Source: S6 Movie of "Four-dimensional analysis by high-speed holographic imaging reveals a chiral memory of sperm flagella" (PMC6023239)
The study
The authors use digital holographic microscopy to record how the flagellum beats and how the head moves, in three dimensions over time, in live mouse, bull and human sperm.

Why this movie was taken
It extends the mouse work to two other species. Three segments play one after another: a free-swimming bull sperm, a second free-swimming bull sperm, and a free-swimming human sperm. Species is printed at top right. Sperm were selected by swim-up and filmed in HS medium at room temperature in shallow chamber slides. There is no stain or fluorescent marker: each grey image is a projection onto the XY-plane reconstructed from a hologram, cropped, with contrast and brightness auto-adjusted. Sampling was 100 frames per second, with a 20x objective for bull and 40x for human, so sizes cannot be compared directly. No scale bar is visible in the frames seen. The printed clock (s) probably restarts with each segment; this is not stated.

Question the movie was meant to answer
How do the head and flagellum of bull and human sperm move as the cells swim, and does the brightness of the head change over time?

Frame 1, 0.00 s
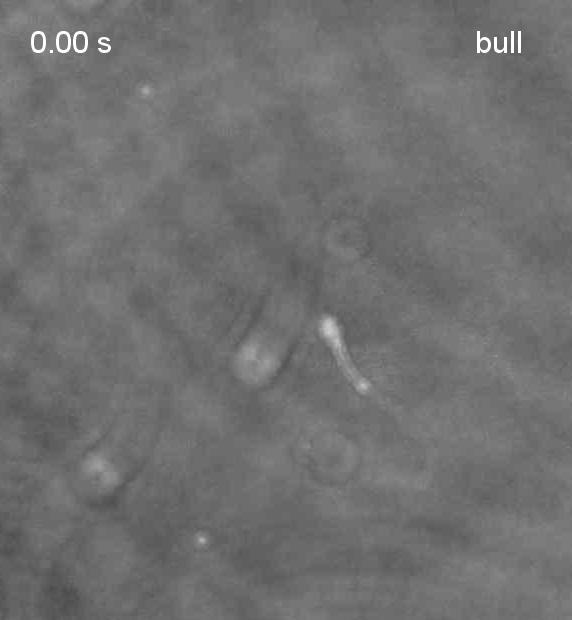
A bull sperm is a cell built for swimming: a flattened, paddle-shaped head packed with condensed DNA, a mitochondria-wrapped midpiece, and a long, thinning principal piece. Along the flagellum, dynein motors use ATP to slide the axoneme's microtubule doublets. Because the doublets are anchored at the base, sliding becomes bending, and bends travelling toward the tip push the cell forward. If the beat leaves one plane, its torque can roll the cell about its long axis. A flat head would then present alternately its face and its edge, so without any stain its brightness could change with the optical path through it. The experiment probes this link between beat, head movement and head brightness.

Here the sperm probably has its head at the thicker, brighter end, with the curved segment behind it being the midpiece, already bent to one side. The principal piece is barely detectable as a faint extension beyond the small bright spot at the far end of that segment. That spot could be a retained cytoplasmic droplet or a stretch of flagellum tilted along the viewing axis. The head is little more than twice as long as it is wide, a paddle outline that suggests its face more than its edge, but one frame cannot establish its orientation, swimming direction or rolling.

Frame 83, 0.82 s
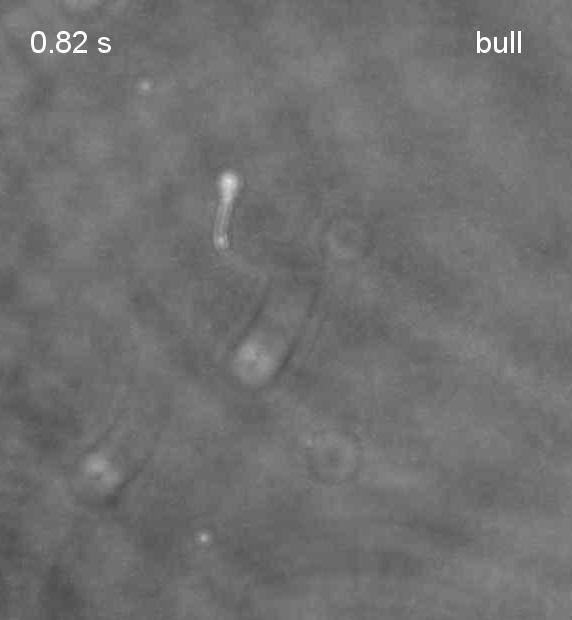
The bull sperm swims head-first while its head turns about its long axis, so its brightness reports orientation. The cell covers about 2.5 times the distance between its head and the spot behind it in 0.82 s. Neighbouring blurred bodies stay put and keep their brightness, so neither drift nor display scaling explains the changes. The head brightens around 0.14, 0.34, 0.54 and 0.73 s and is broad and dim in between. A flat head turned edge-on would do this, because light crosses a longer path of dense chromatin. The flagellum looks almost straight at the first three flares and sweeps widely between them, as expected if the beat plane lies near the plane of the head and turns with it. At the fourth, the head-to-spot segment is also strongly shortened, so the front of the cell tips along the viewing axis before the head narrows to a bar at 0.78 s.

Flares about 0.2 s apart would mean roughly 2.5 turns per second if each marks a half-turn. The wide midpiece swing also changes side from one broad view to the next (0.04, 0.24, 0.44 and 0.62 s), as if the cell showed alternate faces; rocking through half a turn and back would look the same.

The spot travels with the cell, favouring a fixed structure such as a droplet or the midpiece end. A second spot lights up at the far end of the straight flagellum at 0.16, 0.36 and 0.56 s, probably where the flagellum runs along the viewing axis.

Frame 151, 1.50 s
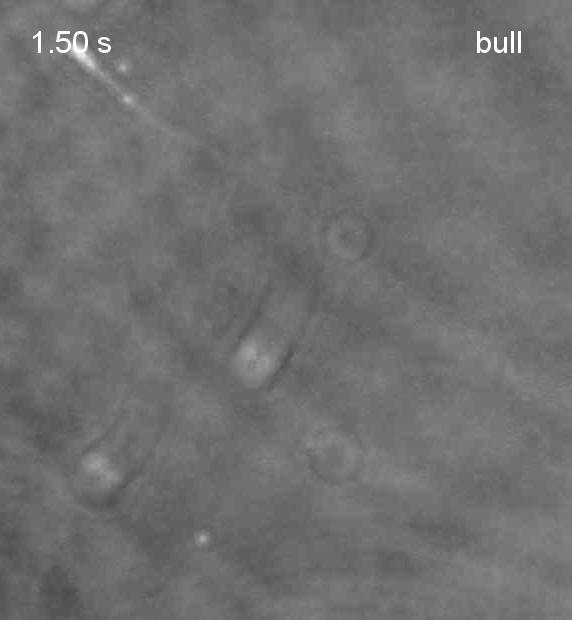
The bull sperm keeps propelling itself while its head shows its edge three more times, around 0.96, 1.16 and 1.34 s. It advances nearly three head-to-spot lengths in 0.68 s, at higher net speed than before. The head swings side to side, the usual reaction to flagellar side forces, which inertia barely resists at this scale. A small particle beside its path, still until the sperm nears, shifts about 0.4 of that length onward, probably dragged by its flow or touched.

At each flare the head narrows to a bright bar and the flagellum straightens; by 1.06 and 1.26 s the head is broader and dimmer and the flagellum curved. Flares keep coming about 0.2 s apart, so the estimate of 2.5 turns per second holds. The widest swings of the midpiece again go to one side near 1.0–1.1 s, the other near 1.2–1.3 s, and back by 1.46 s. An asymmetric beat viewed from alternate faces would do this, which favours turning from one face to the other over small rocking. In mouse sperm, too, the head is brightest as it passes through the vertical between its two faces (PMC4354980).

At 1.50 s the clock label obscures the head. The principal piece clearly continues past the near spot, which is therefore not the flagellar tip and fits a droplet or the midpiece's end.

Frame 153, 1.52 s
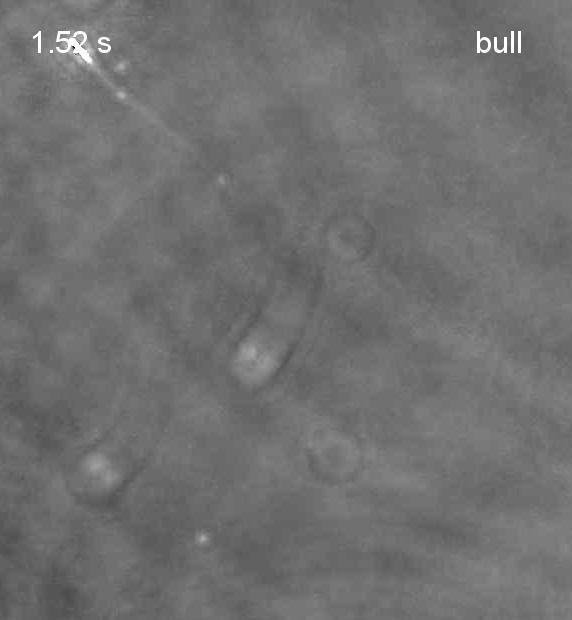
The bull sperm's head has now turned its narrow edge toward the light again: in 0.02 s it flares to a compact, saturated bar while the midpiece and principal piece behind it lie almost straight. This repeats the pairing seen at earlier flares and further supports the beat plane turning with the flat head. It comes about 0.18 s after the flare at 1.34 s, keeping the rhythm of roughly 2.5 turns per second if each flare marks a half-turn. Rocking from face to face is not excluded.

The cell moves forward by roughly a tenth of the head-to-spot distance, while the nearby particle hardly shifts, so the particle is not attached to the cell.

A second bright spot appears just beyond the visible principal piece, almost in line with it. The same spot lit up at the flares of 0.16, 0.36 and 0.56 s, far from here, so it belongs to the cell and is not a passing particle. The far flagellum there is probably bent along the viewing axis, so light crosses more of its length, as expected when the beat plane stands on edge.

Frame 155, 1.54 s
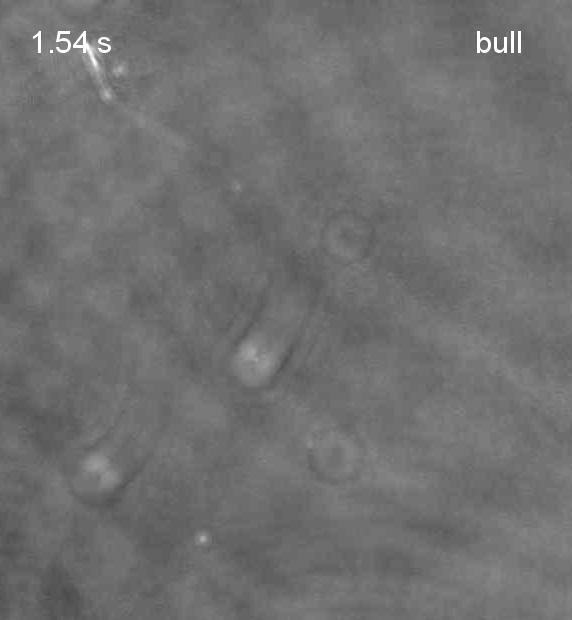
The bull sperm's flagellum drives a rapid side-swing of the front of the cell. In 0.02 s the head-to-spot segment pivots by roughly 25°, and the spot moves about a quarter of that segment's length sideways while the principal piece behind keeps nearly its old line. The straight flagellum now has a clear bend at the spot, where the stiff, mitochondria-wrapped midpiece probably gives way to the principal piece. Dynein-driven sliding, resisted at the base, probably forms this bend.

The flare is fading but not over: the visible part of the head is still a narrow, bright bar, with scattered light beside it, though the clock label partly hides it. That fits a roll of 2.5 turns per second, which would turn the head by only about 18° in this time.

The far bright spot dims and moves away from the head by about a quarter of a head-to-spot length. That fits a bend along the viewing axis travelling toward the tip as the beat plane leaves the vertical.

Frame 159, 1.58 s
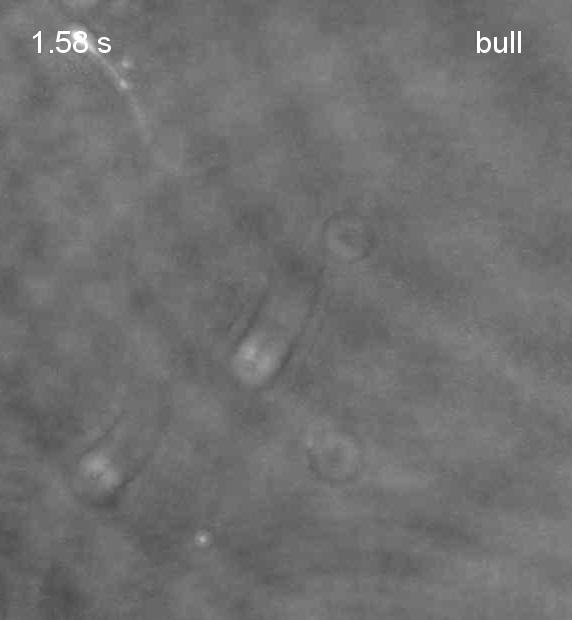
The bull sperm's flagellum passes its bend toward the tip and then throws the opposite one. By 1.56 s the bend that began at the spot has spread into the principal piece, which curves further along its length. By 1.58 s the midpiece arcs the other way and the principal piece turns to the opposite side, while the earlier bend survives as a hook near the tip. The head-to-spot segment pivots back by about 25°, probably because fluid forces from the reversed bend swing the front of the cell.

Dyneins on opposite sides of the axoneme probably take turns driving the sliding. From near-straight at 1.52 s, through one bend, to the reversal takes roughly 0.05 s. If that is half a cycle, the beat is near 10 Hz. The whole run agrees: the front end has been swinging at about 8 and 13 Hz together, the pair expected when a 10 Hz beat is seen in a plane turning 2.5 times per second. The cell then makes about two beats per head flare.

The midpiece dims as it curves, consistent with less tilt along the viewing axis, but the label hides much of the head. The far spot is gone by 1.56 s, as after earlier flares, which fits the tail's bends swinging back into the projected plane.

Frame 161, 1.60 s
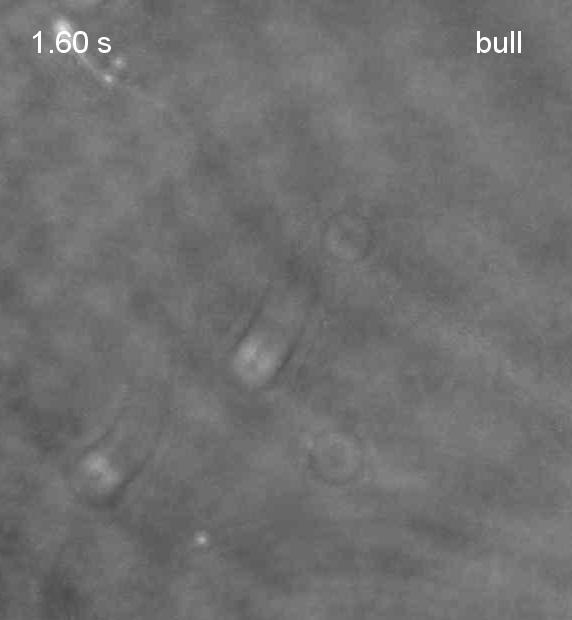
The bull sperm's flagellum throws its bend back to the other side while the cell lunges forward. The principal piece pivots about the spot by roughly 35–40° in 0.02 s, crossing the line of the midpiece, and the midpiece straightens from its arc. The head-to-spot segment keeps its angle but advances by about a fifth of its length, more than twice the average pace, so thrust probably surges within each beat.

The bend at 1.54 s was followed by its opposite at 1.58 s, and a bend to the first side now starts again near the spot while the one before it still curls the far tail. Two opposite bends thus share the flagellum, as in a travelling wave. A repeat after 0.06–0.08 s would be somewhat faster than the 10 Hz average, but a bend caught at its start comes early in its cycle, and roll can shift its apparent timing.

The head, now partly clear of the label, looks rounded and is no longer flaring, so it has probably turned away from edge-on since 1.52 s. The particle follows only about half as far as the spot, as expected if flow drags it. The dimmer principal piece may be leaving the projected plane.

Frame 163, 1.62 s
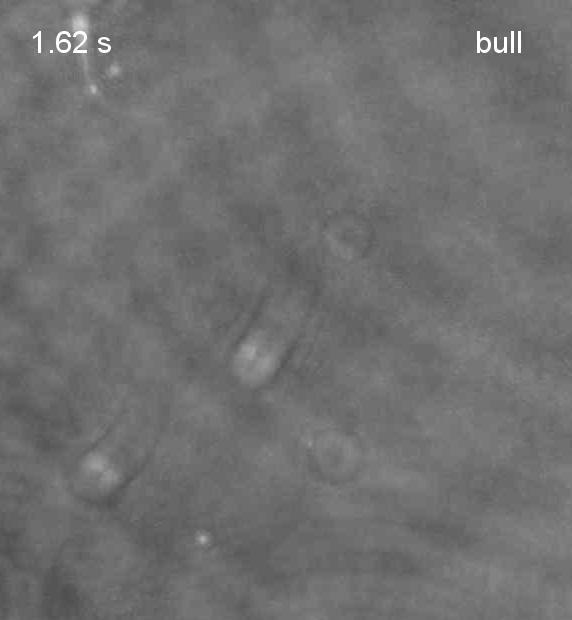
The bull sperm spends this part of its beat swinging its front end instead of advancing. In 0.02 s the head-to-spot segment pivots by roughly 30°. The head moves one way and the spot the other, each by about a quarter of that segment's length, so the segment turns about a point near its middle and gains almost no forward ground. With negligible inertia, the lunge seen at 1.60 s stops as soon as thrust falls, which supports surging within each beat.

The faint principal piece beyond the spot seems to keep its previous slant, leaving a new bend at the spot like the one at 1.54 s. If that is the same phase, this cycle takes about 0.08 s, or roughly 12 Hz, close to the 10 Hz average given the 0.02 s between views and the added roll.

The particle shifts the same way as the spot but only about half as far, again fitting drag by flow. The visible part of the head is rounded and well below its flare brightness, so it is probably turning its face toward the viewer between flares.

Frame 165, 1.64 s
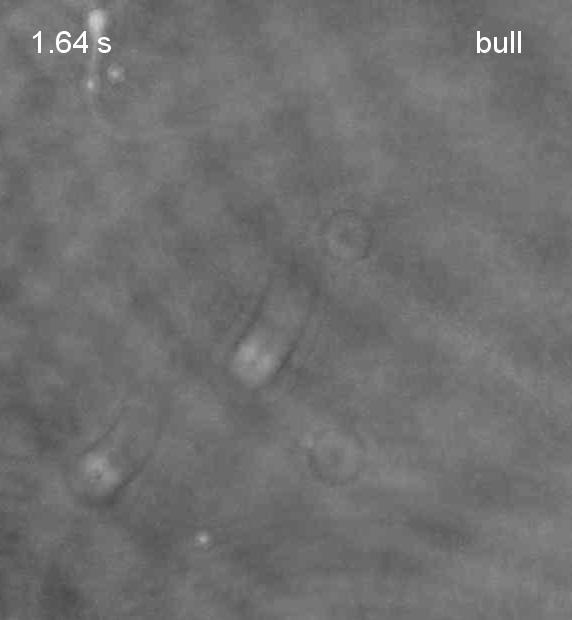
The bull sperm's flagellum passes its new bend toward the tip while the front end pivots about the back of the head-to-spot segment. At 1.62 s the faint principal piece slanted away directly from the spot. Now it first continues the midpiece's line and curves further along, so the bend has moved distally. The same step followed the bend at 1.54 s, which supports a cycle of about 0.08 s here, slightly shorter than the run's average.

The segment turns by about 15°, carrying the head sideways by roughly a quarter of its length, while the spot creeps forward by only a twentieth. The particle slips slightly backward as the spot advances. Local flow therefore probably reverses within the beat, and drag toward the spot's motion is too simple.

The head is broad and dim, as in the face views midway between earlier flares, which fits about a quarter-turn since 1.52 s. The particle also dims and blurs, so a focus change could contribute.

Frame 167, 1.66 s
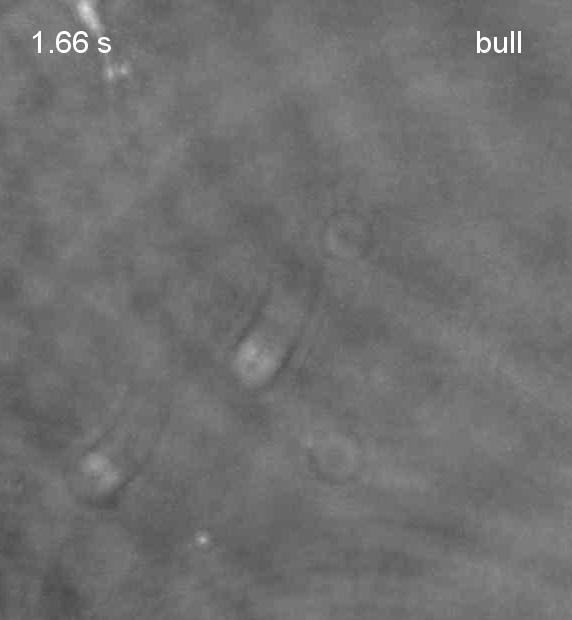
The bull sperm's flagellum swings the front end again, but this time the cell also gains ground. In 0.02 s the head-to-spot segment pivots by about 28°. The spot sweeps sideways by roughly 0.3 of the segment's length and the head moves the other way by about half as much. The whole segment advances by around 0.15 of its length, so pivoting and thrust overlap more than the near-standstill at 1.62 s suggested.

The faint principal piece first trails almost straight back from the spot, with a slight opposite bend there, and then hooks round farther out. The hook is the bend that started at the spot at 1.62 s, now carried most of the way to the tip. This is nearly the posture of 1.58 s, so 0.08 s again fits one cycle and the bends clearly travel from base to tip.

The particle follows the spot at about 40% of its displacement, again fitting drag by flow, and their gap halves. The head looks narrower and brighter, probably turning toward edge-on, although the field edge cuts into it.

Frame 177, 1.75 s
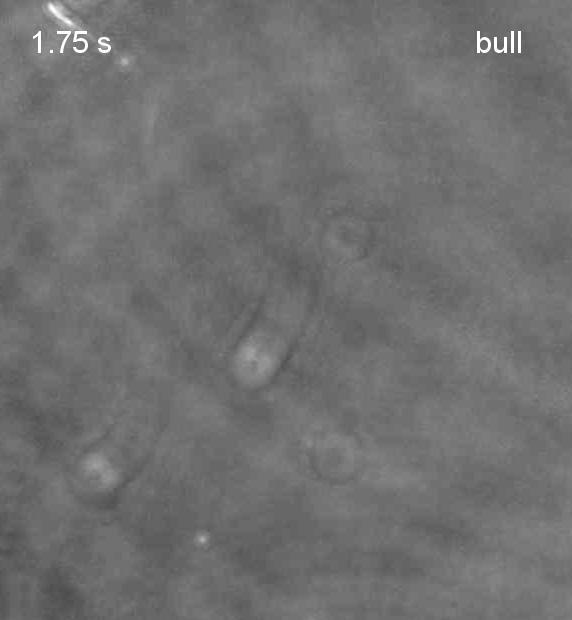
The bull sperm reaches the field edge and shows its head's edge once more as it leaves. At 1.70 s the part of the head still in view flares to saturation, about 0.18 s after the flare at 1.52 s, so the roll keeps its rhythm of roughly 2.5 turns per second. The flagellum again looks nearly straight at that moment, and the far spot lights up at its end and is gone by 1.72 s. Head flare, straight tail and far spot thus recur together, which strengthens the view that the beat plane turns with the flat head. The front of the cell then swings back along the edge by 25–30° from its angle at 1.66 s and curves, so the beat continues.

The near spot moves forward at 1.68 s and then probably passes under the clock label. The one bright spot left is most likely the particle, which hardly moves while the cell passes it. That confirms it is not attached and suggests the flow drags it back and forth with little net transport.

The faint principal piece slants one way at 1.68–1.72 s and is nearly upright or slightly reversed by 1.75 s, as expected if a bend is travelling toward the tip. It also brightens, perhaps by tilting along the viewing axis or entering focus.

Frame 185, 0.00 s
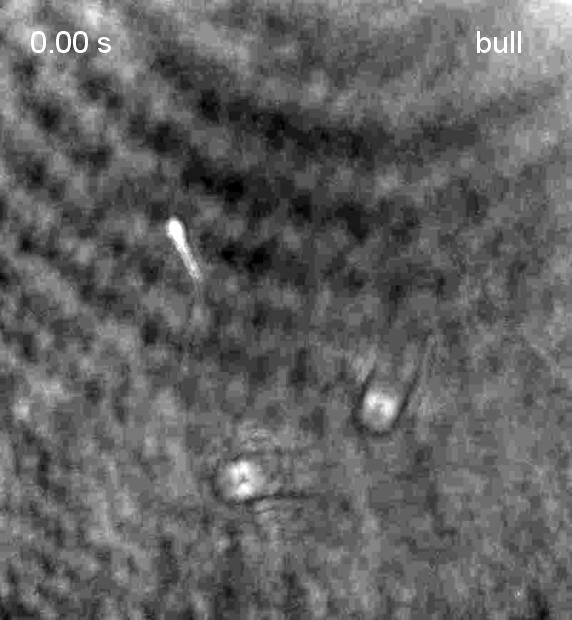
A second bull sperm now takes over, so nothing here continues the first cell's behaviour, and the clock's return to zero confirms that it restarts with each segment. This cell shows the same layout: a compact, bright head, a straight, tapering midpiece and a very faint principal piece. The principal piece leaves the midpiece at a slight angle, so this flagellum also seems to bend where the stiff, mitochondria-wrapped part probably ends.

No distinct bright spot marks that junction here. The spot on the first sperm was therefore probably a feature of that cell, such as a retained cytoplasmic droplet, instead of the normal midpiece end, although tilt or focus could hide one here.

The head is clearly wider than the midpiece, a paddle outline closer to the first cell's broad face views than to its narrow flares. Auto-contrast prevents comparing brightness between segments, so its orientation, swimming and roll remain open until it moves.

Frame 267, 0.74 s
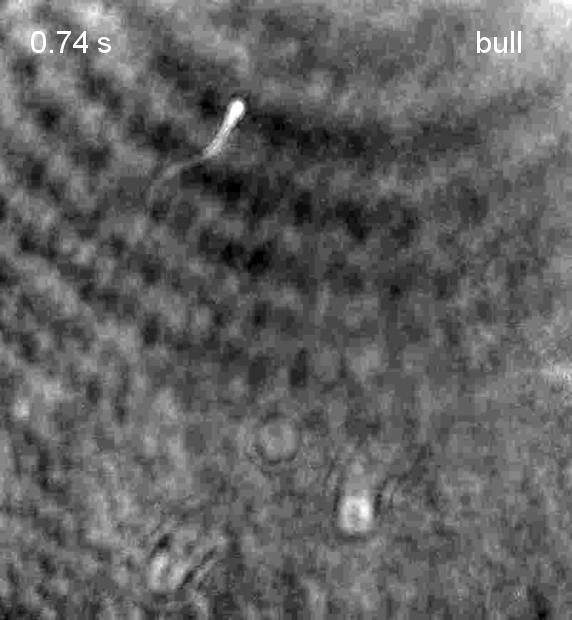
The second bull sperm swims head-first along a curved path, with no sign of the rolling inferred for the first. Its head covers about 2.5 midpiece lengths in 0.74 s at steady speed, while its axis turns steadily the same way, by nearly 50° in all. The flagellum is probably beating asymmetrically: without rolling to average it out, a bias to one side steers the cell round, as known for non-rolling bull sperm (PMC8387022).

The head keeps its broad paddle outline and brightness throughout, with none of the first cell's flares, so it probably holds its face toward the viewer. The flagellum bends visibly to both sides of the midpiece line, and the front end rocks through about 30° every 0.06 s, a beat near 16 Hz. A flat head lying in the plane of a nearly flat beat explains all three: constant brightness, large visible bends and a curving path.

At 0.74 s the principal piece carries successive opposite bends, consistent with a travelling wave. Still no spot marks the midpiece end, favouring a droplet on the first cell. Two blurred bodies, probably out-of-focus sperm, move roughly the opposite way, so drift is not carrying this cell.

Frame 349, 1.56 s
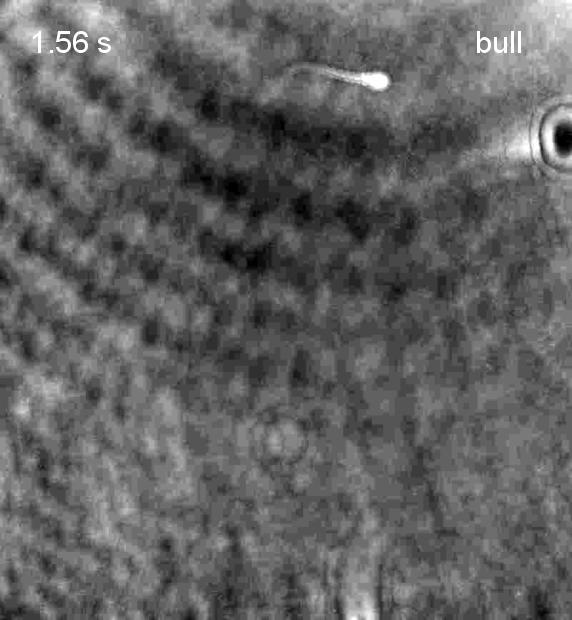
The second bull sperm keeps steering along an arc without rolling. Its head travels nearly three midpiece lengths in 0.82 s, at its earlier pace, while its axis turns by about 50°. That is roughly 60° per second, the same rate as before, so a constant bias in the beat is more likely than a brief steering response. At that rate a full circle would take nearly 6 s.

The midpiece bows to both sides within each beat: its hollow faces the inside of the turn at 1.28 and 1.42 s and the outside at 1.32 s. The front end rocks with it about 16 times per second around the steadily turning axis. A modest difference between the two opposite bends, probably from dynein-driven sliding that favours one side, would be enough to steer the cell.

The head stays broad and bright through straight and curved phases alike, so its brightness does not follow the beat when the cell does not roll. Out-of-focus bodies, probably sperm, move in opposing directions, which further argues against drift.

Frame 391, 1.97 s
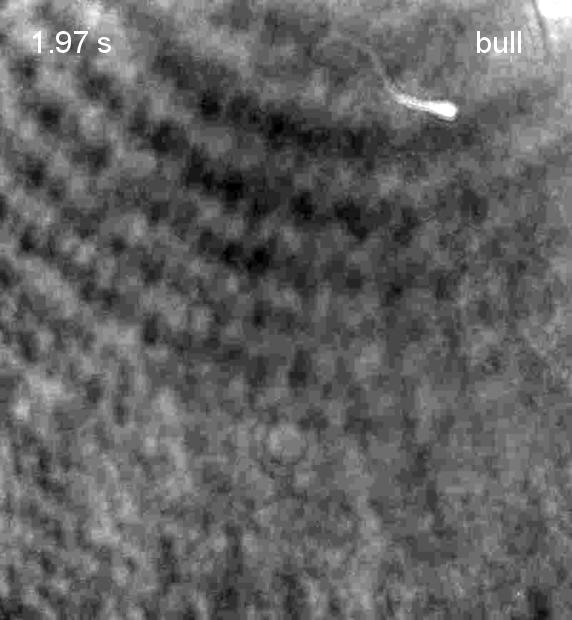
The second bull sperm swims on at its usual pace and keeps turning. Its head covers about 1.5 midpiece lengths in 0.41 s while its axis turns by nearly 30°, close to 70° per second. The turn thus hardly varies over the whole segment, and the path fits a single circular arc, which supports a constant bias in the beat of a cell that does not roll.

The head axis also rocks through about 30° every 0.06 s, as flagellar side forces would produce, so its angle at any single moment says little about steering. The flagellum curves with its hollow toward the outside of the turn at 1.84 and 1.97 s but toward the inside at 1.94 s. The inward bias must therefore come from a small inequality between these alternating bends, not from a fixed curve.

The head stays bright and broad, with no sign of a full roll. A neighbouring out-of-focus body, probably a sperm, alternates between dark and bright as it leaves, perhaps from rolling or a depth change.

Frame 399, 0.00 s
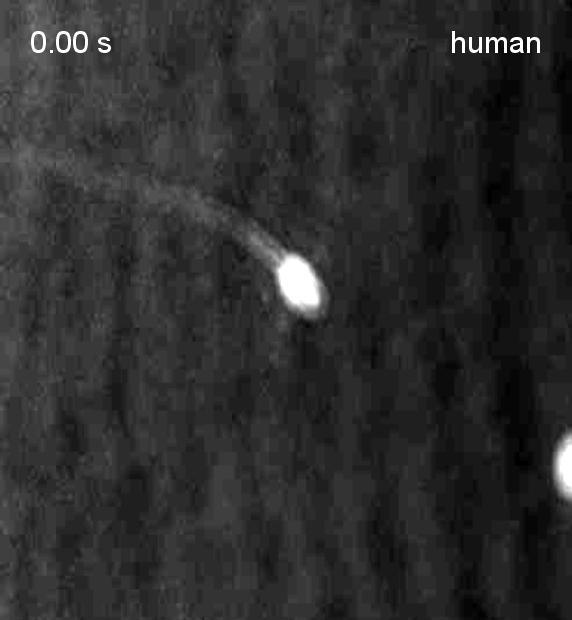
A human sperm now replaces the bull cells, so the behaviour of the second bull sperm ends here, with its turning circle incomplete. The human cell has the same basic design, an oval, chromatin-packed head pushed along by a tapering flagellum. The flagellum bends smoothly to one side from the neck onward and fades about five head lengths back, near the field edge, so its distal part is undetected, out of focus or beyond the field.

The head sits roughly 20° off the line of the midpiece, probably because the flagellum is already bent near its base. Its bright core is about 1.5 times longer than wide. Human heads are known to have similar proportions face-on and look narrower edge-on, so this view may be nearer face-on. Because auto-contrast saturates the head, its brightness alone cannot show orientation. A thin, dimmer rim at the front may be the less dense acrosomal region, or simply blur.

A second bright body at the field edge is probably another sperm's head. Swimming and rolling cannot be judged yet.

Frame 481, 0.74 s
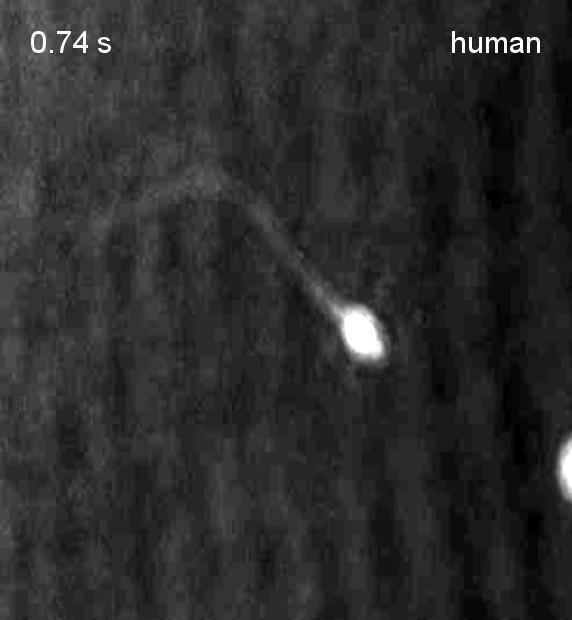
The human sperm beats with large swings of its head but gains little ground. Its head ends only about 1.2 head lengths from its start after 0.74 s. Between 0.60 and 0.74 s alone, it sweeps sideways by roughly that distance while the midpiece direction swings by about 60°. Dynein-driven bends form to alternate sides along the flagellum, and their side forces probably swing the head. The large swing to one side peaks near 0.20 and 0.58 s, about 0.4 s apart, with smaller swings in between. Room temperature probably slows the motors, though movement along the viewing axis could hide some progress. The neighbouring head hardly moves, so drift is small.

The head's saturated core swells, often with streaks of scattered light, near 0.14, 0.26, 0.40 and 0.52 s, about every 0.13 s. The neighbouring head does not swell with it, so this is not display scaling. If, as in the first bull sperm, each flash marks a half-turn, the cell rolls about four times per second.

The head outline changes more slowly: narrow and oval at 0.30–0.34 and 0.72–0.74 s, round around 0.10–0.18 and 0.44–0.60 s. The outline follows the side of the swing, so tilt along the viewing axis probably mixes with roll; defocus could contribute.

